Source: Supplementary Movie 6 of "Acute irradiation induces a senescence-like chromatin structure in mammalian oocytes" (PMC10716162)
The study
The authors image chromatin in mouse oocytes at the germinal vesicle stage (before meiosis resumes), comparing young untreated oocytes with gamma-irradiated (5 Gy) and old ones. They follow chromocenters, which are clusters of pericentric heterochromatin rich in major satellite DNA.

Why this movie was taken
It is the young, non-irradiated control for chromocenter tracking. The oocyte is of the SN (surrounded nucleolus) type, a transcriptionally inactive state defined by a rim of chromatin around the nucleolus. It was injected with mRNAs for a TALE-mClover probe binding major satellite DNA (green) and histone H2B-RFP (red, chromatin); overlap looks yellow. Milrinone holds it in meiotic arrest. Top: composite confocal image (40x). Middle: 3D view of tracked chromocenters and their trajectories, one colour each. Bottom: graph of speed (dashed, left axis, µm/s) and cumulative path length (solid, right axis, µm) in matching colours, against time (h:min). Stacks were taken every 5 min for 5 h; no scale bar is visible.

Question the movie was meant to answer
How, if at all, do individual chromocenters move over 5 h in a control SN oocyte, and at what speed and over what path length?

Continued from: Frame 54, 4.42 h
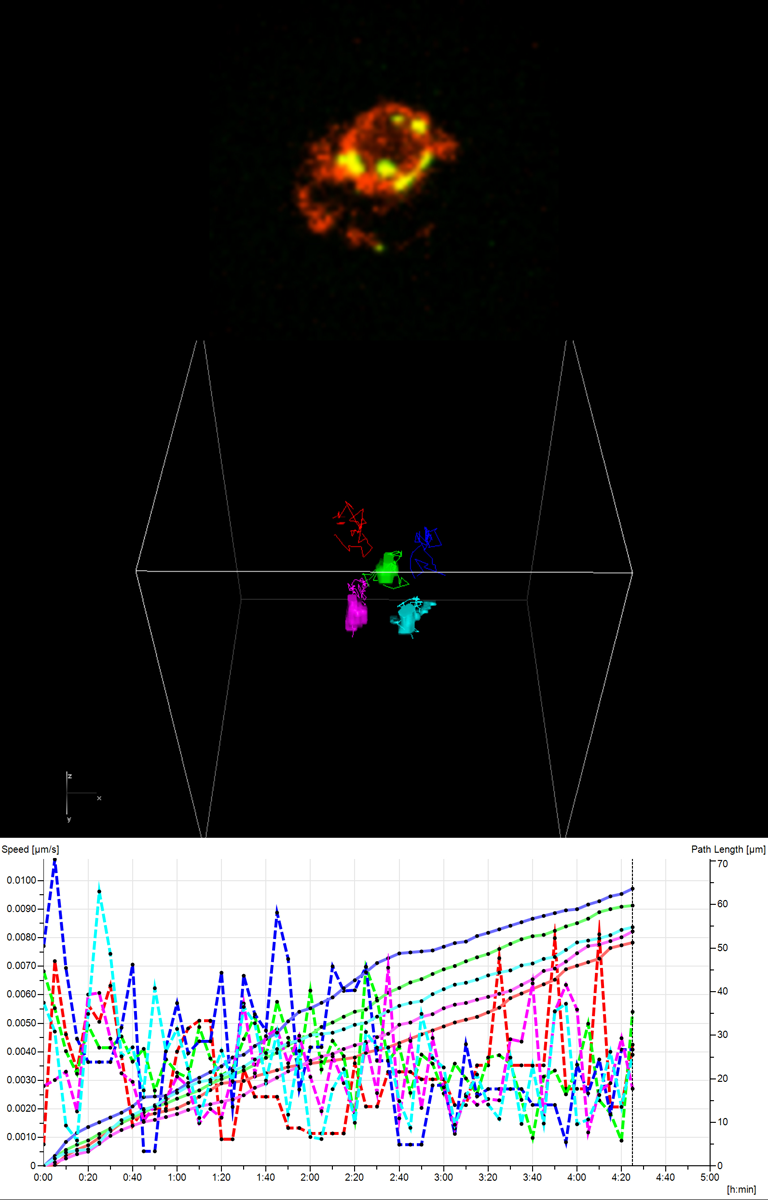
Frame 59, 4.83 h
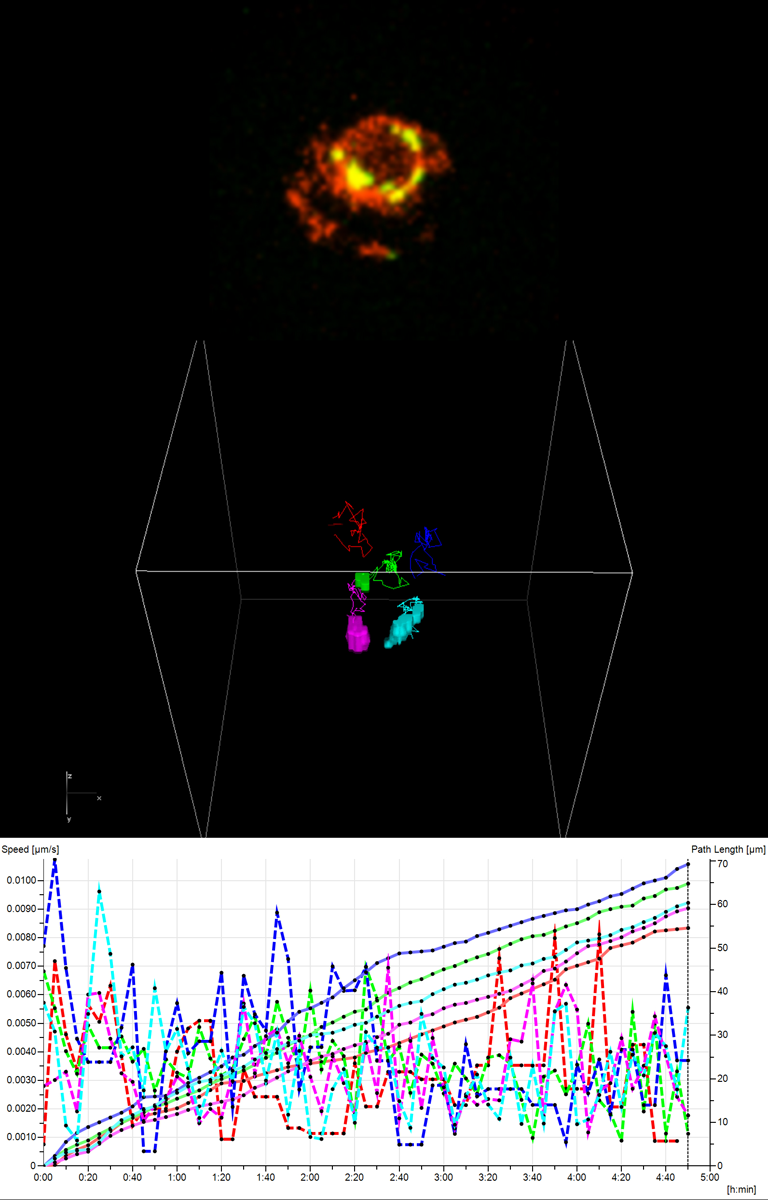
The inner chromocenter leaves the arc's neighborhood and closes on the large cluster while the germinal vesicle drifts faster. The gap between inner focus and large cluster shrinks progressively from 4:30, until both lie within one broad patch at 4:50; a smaller piece of satellite signal stays near the arc's end. The arc and large cluster keep their spacing, so simple nuclear rotation does not explain the approach. Fusion is not established, because the tracked surfaces remain apart in the 3D view and the overlap may lie in different depths. A small focus separates from the outer side of the large cluster, and across the nucleolus the upper rim foci line up into a longer chain. The outlying focus sways sideways, and the chromatin shifts most strongly at 4:35–4:40, away from the nucleolar side, so the drift I called steadier is now uneven.

Paths reach about 55–70 µm, adding roughly 4–6 µm each (about 0.002–0.004 µm/s), far more than net travel. The inner track's surface moves gradually toward the large cluster's side, consistent with its modest late speeds. The longest track's 0.0067 µm/s burst at 4:40 ends with only a fragment of surface visible, so it is doubtful. The SN configuration persists, but individual chromocenters change neighbours within it.

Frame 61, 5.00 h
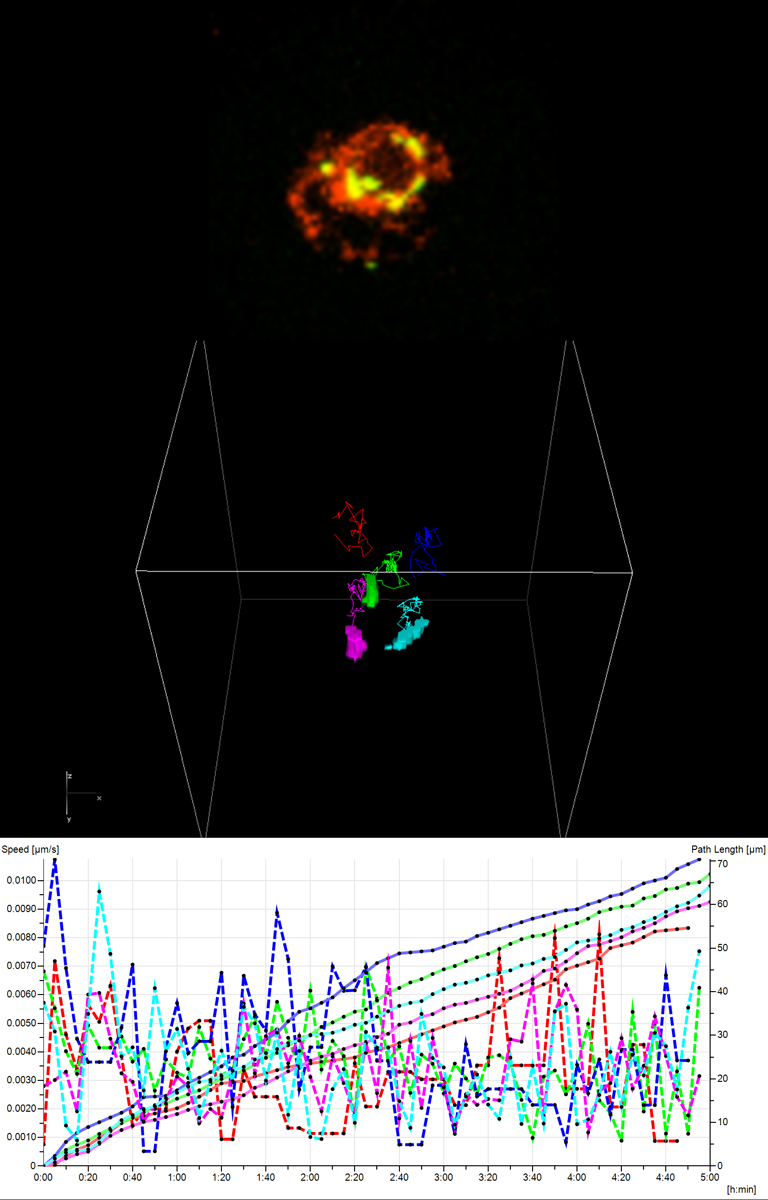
The chromocenters finish the recording still jostling within an intact SN arrangement. The germinal vesicle drifts further, by about 1 µm on a rough scale, carrying the rim clusters and outlying satellite focus in broadly the same direction. The focus also slides sideways farther than most of the rim, so tilt or local chromatin flexing probably adds to the drift. The inner satellite focus reappears as a distinct lobe of the broad patch, which weakens the case for the fusion I left open in the last note, but it still lies beside the large cluster rather than the arc. H2B strands now trace a fuller loop around the chromatin-poor gap, perhaps because tilt brings more peripheral chromatin into view.

Late speed rises to about 0.0075 µm/s for the arc and 0.006 µm/s for the inner track are doubtful: the arc's surface shrinks to a block at 4:55 and recovers, while the inner surface elongates. Final paths reach about 55–71 µm, averaging roughly 0.003–0.004 µm/s. The two intermittently detected tracks stop before 5 h. This control thus shows persistent but confined movement in which chromocenters can trade neighbours along the nucleolus, with nuclear motion and segmentation inflating the distances.

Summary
This oocyte keeps its SN chromatin architecture for 5 h while its chromocenters move continually and change neighbours within it. Milrinone keeps cAMP high, so meiosis does not resume, and the satellite clusters stay around the presumed nucleolus, probably tethered by the heterochromatin rim. The germinal vesicle carries the whole group: it drifts with sideways reversals in one overall direction until about 3.7 h, a few micrometres on a rough scale, then drifts back, fastest after 4.5 h, and ends about 1 µm past its starting position. On top of this, one inner chromocenter shuttles along the rim. It leaves the large cluster's side and reaches the arc by about 0.5 h, mostly stays in contact with it, parts from it transiently around 2.1–2.4 h, stands apart from 4.2 h and closes on the large cluster by 4.8 h. A small focus appears beside the large cluster from 0.75 h and repeatedly touches and leaves it, and a rim cluster across the nucleolus resolves into two at about 3.3–3.9 h and then closes up. The outlying satellite focus shares the nuclear drift but makes its own excursions, notably near 1.5 h. These contacts and separations are visible, but permanent fusion is not shown, and the ring does not dissolve.

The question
The movie answers this partly. Chromocenters do move in this control SN oocyte, by irregular, confined wandering in which neighbours join and part. Plotted speeds mostly lie between 0.001 and 0.007 µm/s, with bursts to about 0.011, and average roughly 0.003–0.004 µm/s. Paths grow steadily, from about 15–25 µm at 1.42 h to 55–71 µm at the end, while net travel is only a few micrometres at most. Much of the sideways movement is shared: steps of the arc and large cluster correlate at about 0.7, yet the inner focus shifts by some 2–3 µm relative to the large cluster while the arc's spacing from it changes much less. True mobility remains uncertain because nuclear motion is not visibly subtracted, segmentation changes shape, and two tracks often lack surfaces, show flat speeds that look interpolated, and stop early. In the irradiated companion movie, three tracked chromocenters reach about 90–100 µm, but one oocyte of each kind cannot establish a difference.

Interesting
First, the inner chromocenter changes partners, moving from near the large cluster to the arc and back. It may be sliding on the nucleolar surface and making sticky but reversible contacts. Confidence is good for the change of neighbours and low for fusion, because surfaces usually stay apart in the 3D view. Photoactivate one chromocenter and test whether its label mixes with its partner's.

Second, the chromatin drifts away and then returns, though its rim arrangement does not return to the starting one. The germinal vesicle may be pushed by cytoplasmic forces; in other work, actin-based stirring agitates the mouse oocyte nucleus [PMC9424315]. Stage drift is also possible. Track the nuclear envelope and a fixed reference, with and without cytochalasin D.

Third, the outlying satellite focus persists outside the perinucleolar group and partly moves independently. It could be anchored at the nuclear envelope with looser chromatin around it. Confidence is moderate for its separateness and low for anchoring. Label lamin and centromeres, then measure distances in 3D after correcting for rotation.

